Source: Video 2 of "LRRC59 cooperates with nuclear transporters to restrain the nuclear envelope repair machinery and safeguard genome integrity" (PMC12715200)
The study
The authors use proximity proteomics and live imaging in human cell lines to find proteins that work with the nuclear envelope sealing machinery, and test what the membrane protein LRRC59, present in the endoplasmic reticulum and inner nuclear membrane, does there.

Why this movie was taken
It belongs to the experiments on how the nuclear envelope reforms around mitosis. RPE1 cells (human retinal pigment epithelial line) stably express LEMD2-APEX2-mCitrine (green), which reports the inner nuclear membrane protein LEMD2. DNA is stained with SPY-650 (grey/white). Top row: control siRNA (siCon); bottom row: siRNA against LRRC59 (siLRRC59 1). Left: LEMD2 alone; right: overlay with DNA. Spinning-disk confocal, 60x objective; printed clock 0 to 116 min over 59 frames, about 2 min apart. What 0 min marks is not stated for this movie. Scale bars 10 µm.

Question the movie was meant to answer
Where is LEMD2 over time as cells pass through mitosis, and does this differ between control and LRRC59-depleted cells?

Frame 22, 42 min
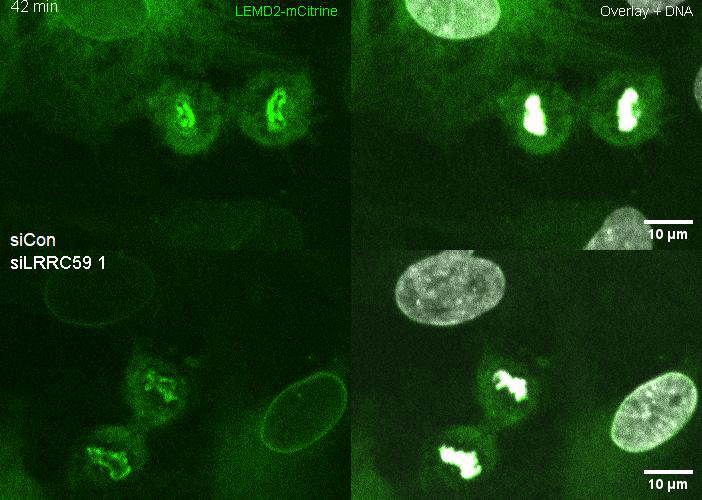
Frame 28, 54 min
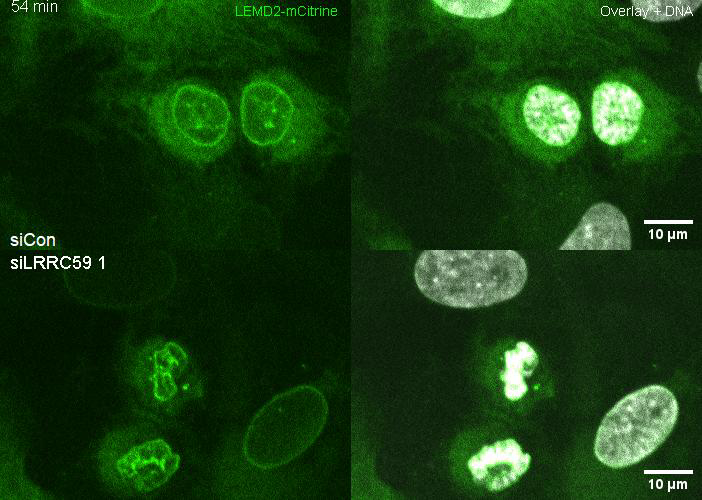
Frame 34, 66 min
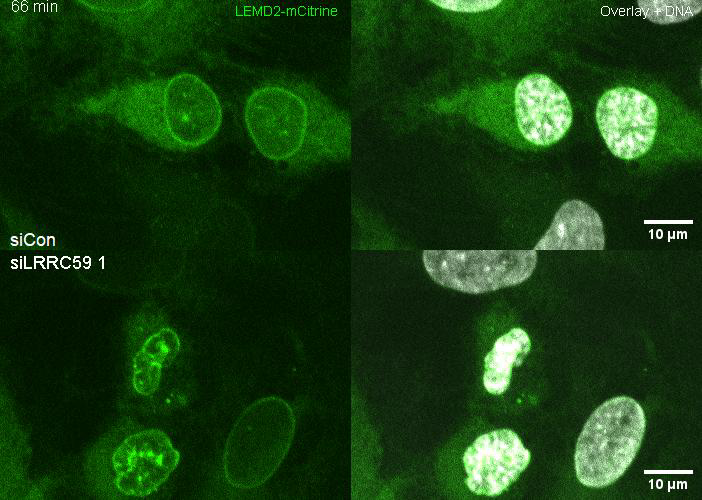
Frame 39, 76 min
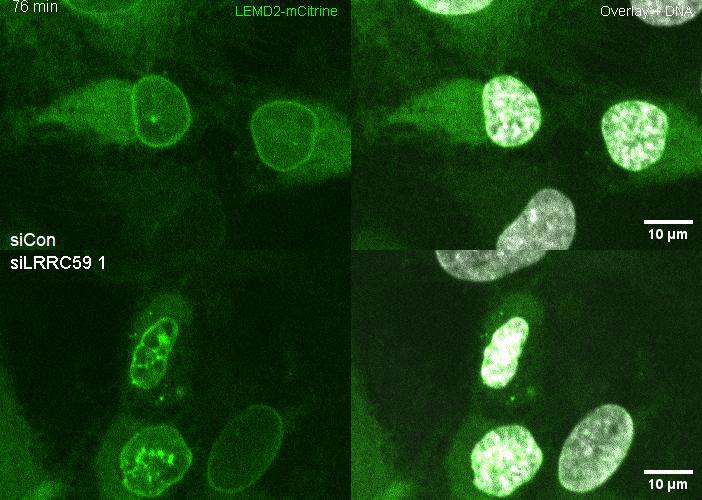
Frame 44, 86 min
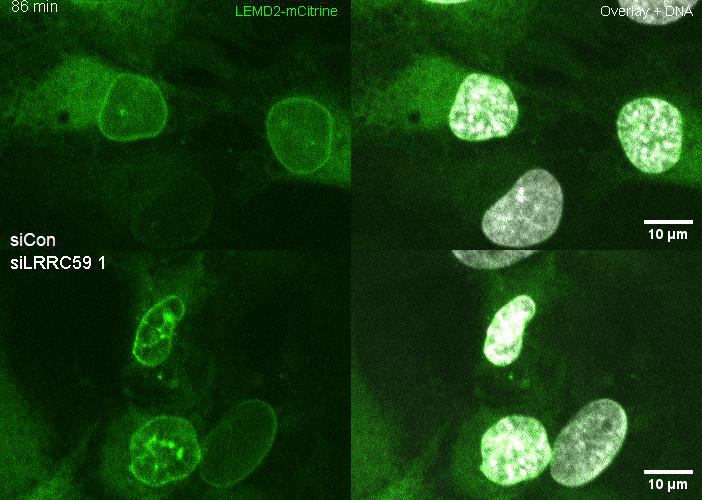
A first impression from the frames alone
An internal LEMD2 structure keeps its pattern for about an hour while the rim smooths and the nucleus reaches control size. LEMD2 returns to chromatin in the same 2 min step as in control, so recruitment timing looks intact. It then becomes an enclosed arc that breaks into coarse segments by about 86 min. These hold their arrangement to 116 min, while the control nuclei are reduced to a few spots by 66 min. Growth and outer smoothing therefore proceed without internal clearance. LEMD2 could be in BAF-anchored assemblies that ESCRT-III and VPS4 fail to dismantle, or in trapped inner-membrane sheets. Persistent LEM2 clusters are known after CHMP7 loss. This is one division, and reporter expression differs between conditions.

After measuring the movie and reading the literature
Leftover LEMD2 strands persist inside a reformed nucleus
In one filmed division of a cell depleted of LRRC59, both daughter nuclei kept bright LEMD2 strands inside for over an hour while both control daughters lost nearly all of theirs, which is what the authors themselves report and picture for this same division.

What cannot be tested first: this movie has one plane and no marker for membrane, CHMP7, VPS4 or BAF, so it cannot show what the internal LEMD2 is or why it stays. It holds one division per condition.

When a cell finishes dividing, LEMD2 coats the chromosome mass, helps seal the new envelope, then thins out to the rim. Both cells begin this in the same 2 min step. The 2 control daughters are nearly clear by about 54 min. The 2 LRRC59-depleted daughters are not. In the rounder one, a band on telophase chromatin becomes enclosed, beads by about 66-76 min, and remains at 116 min. Interior brighter than the rim covers 21 um2 at 54 min and 23.5 at 116; the sister goes from 8 to 13; controls end at 1.3 and 0.2. The arrangement is held: correlation with the 86 min pattern is 0.92 at 76 and 92 min and 0.78 at 116, against at most 0.48 for wrong rotations. One control also correlates well, from a single dot, so it is the amount that separates conditions.

The rounder nucleus grows to 177 um2, as controls do, and its outline rounds up. Its sister stays at 122 um2 and misshapen, so growth without clearance is 1 of 2. The fraction of bright interior also halves in both, mostly by dilution as the interior grows.

Of 4 other movies, Video 6 repeats the excess in 2 of 2 depleted interphase nuclei; Video 1 repeats it at 18 min in 2 of 2 daughters but stops at 20 min; Video 3 shows little difference; Video 10 shows a long internal line in a control. The mother here was already herniated, with internal puncta. The structure is more common after depletion, not exclusive to it.

The best reading is undispersed telophase membrane kept as tubules. Support for membrane and for a pathway shared with CHMP7 and CHMP2A comes from the paper, not from this movie. A VPS4 or BAF failure is untested; CHMP4B kinetics at interphase ruptures are normal.

The authors report this finding in text, citing this video, and Supplementary Fig. 3F shows stills that match this division. Persistent LEM2 after CHMP7 loss was published in HeLa, and trapped Lem2 in yeast. A possible extra, denser DNA under the strands, failed in both daughters. Only per-nucleus numbers are new. Interest is low.

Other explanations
1) Membrane-free LEMD2 polymer instead of tubules: the paper's 3D view favours tubules; a single plane cannot decide. About 15%.
2) Fold of the upper or lower surface seen in section: overlaps with the paper's invaginations; for this arc alone about 15%, untested without z.
3) Higher reporter level: final total nuclear LEMD2 is 1.2-1.3x controls in the rounder nucleus but about 0.8x in the sister, and both keep strands; population blots show unchanged levels. About 5%.
4) Cell-to-cell variation or a pre-existing nuclear defect: a control nucleus has an internal line and the mother was herniated. About 10% for this cell; the paper's counts make it unlikely for the population.
5) Compression, bleaching, focus or repeated frames: no near-duplicate frames, structure far above controls in the same display. Under 2%.
Rivals 1 and 2 overlap with the main account, so the figures do not sum to 100.

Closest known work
Nearest is the source itself, PMC12715200 (opened): same division, same persistence, same tubule reading. Left as new: only my per-nucleus numbers on pattern and area.
PMC8324300 (opened): in HeLa, CHMP7 depletion leaves persistent LEM2 clusters at the reforming envelope and defects lasting into interphase; IST1 loss does not. Same failed dispersal; different depleted protein, and clusters rather than intranuclear tubules in the passages read.
PMC7139201 (opened): in S. japonicus, loss of Vps4 or Vps32 traps Lem2 with Cmp7 in clusters on heterochromatin. Same principle, yeast.
PMC6286407 (abstract only): CC2D1B coordinates ESCRT-III at the reforming envelope. Related regulator.

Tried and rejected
Denser DNA under the strands, as yeast Lem2 clusters hold heterochromatin: rejected. Fine-scale LEMD2-DNA correlation is 0.14-0.22 in the rounder nucleus and 0.15-0.31 in the sister (completing the test that had stopped). These are consistently positive, but within the spread of shifted nulls (SD 0.13-0.22, maxima up to 0.51). The red channel is also about 28-38 levels brighter at bright LEMD2 in the LEMD2-only panel, similar to the overlay difference, and 42-66 levels brighter than surroundings at a cytoplasmic LEMD2 punctum outside the nuclei. Display colour bleed explains this, though that punctum could contain DNA.
Low-pass correlation (0.64-0.74, rounder nucleus) reflects overall layout plus the same bleed.
Pattern correlation as a discriminator between conditions: rejected, control C1 scores high too.
In Video 1 a third, undivided control cell at the frame edge scored 0.58-0.77 at 16-20 min and was left out because it had not divided; the two depleted nuclei merged in the mask at 20 min, so 18 min is used.

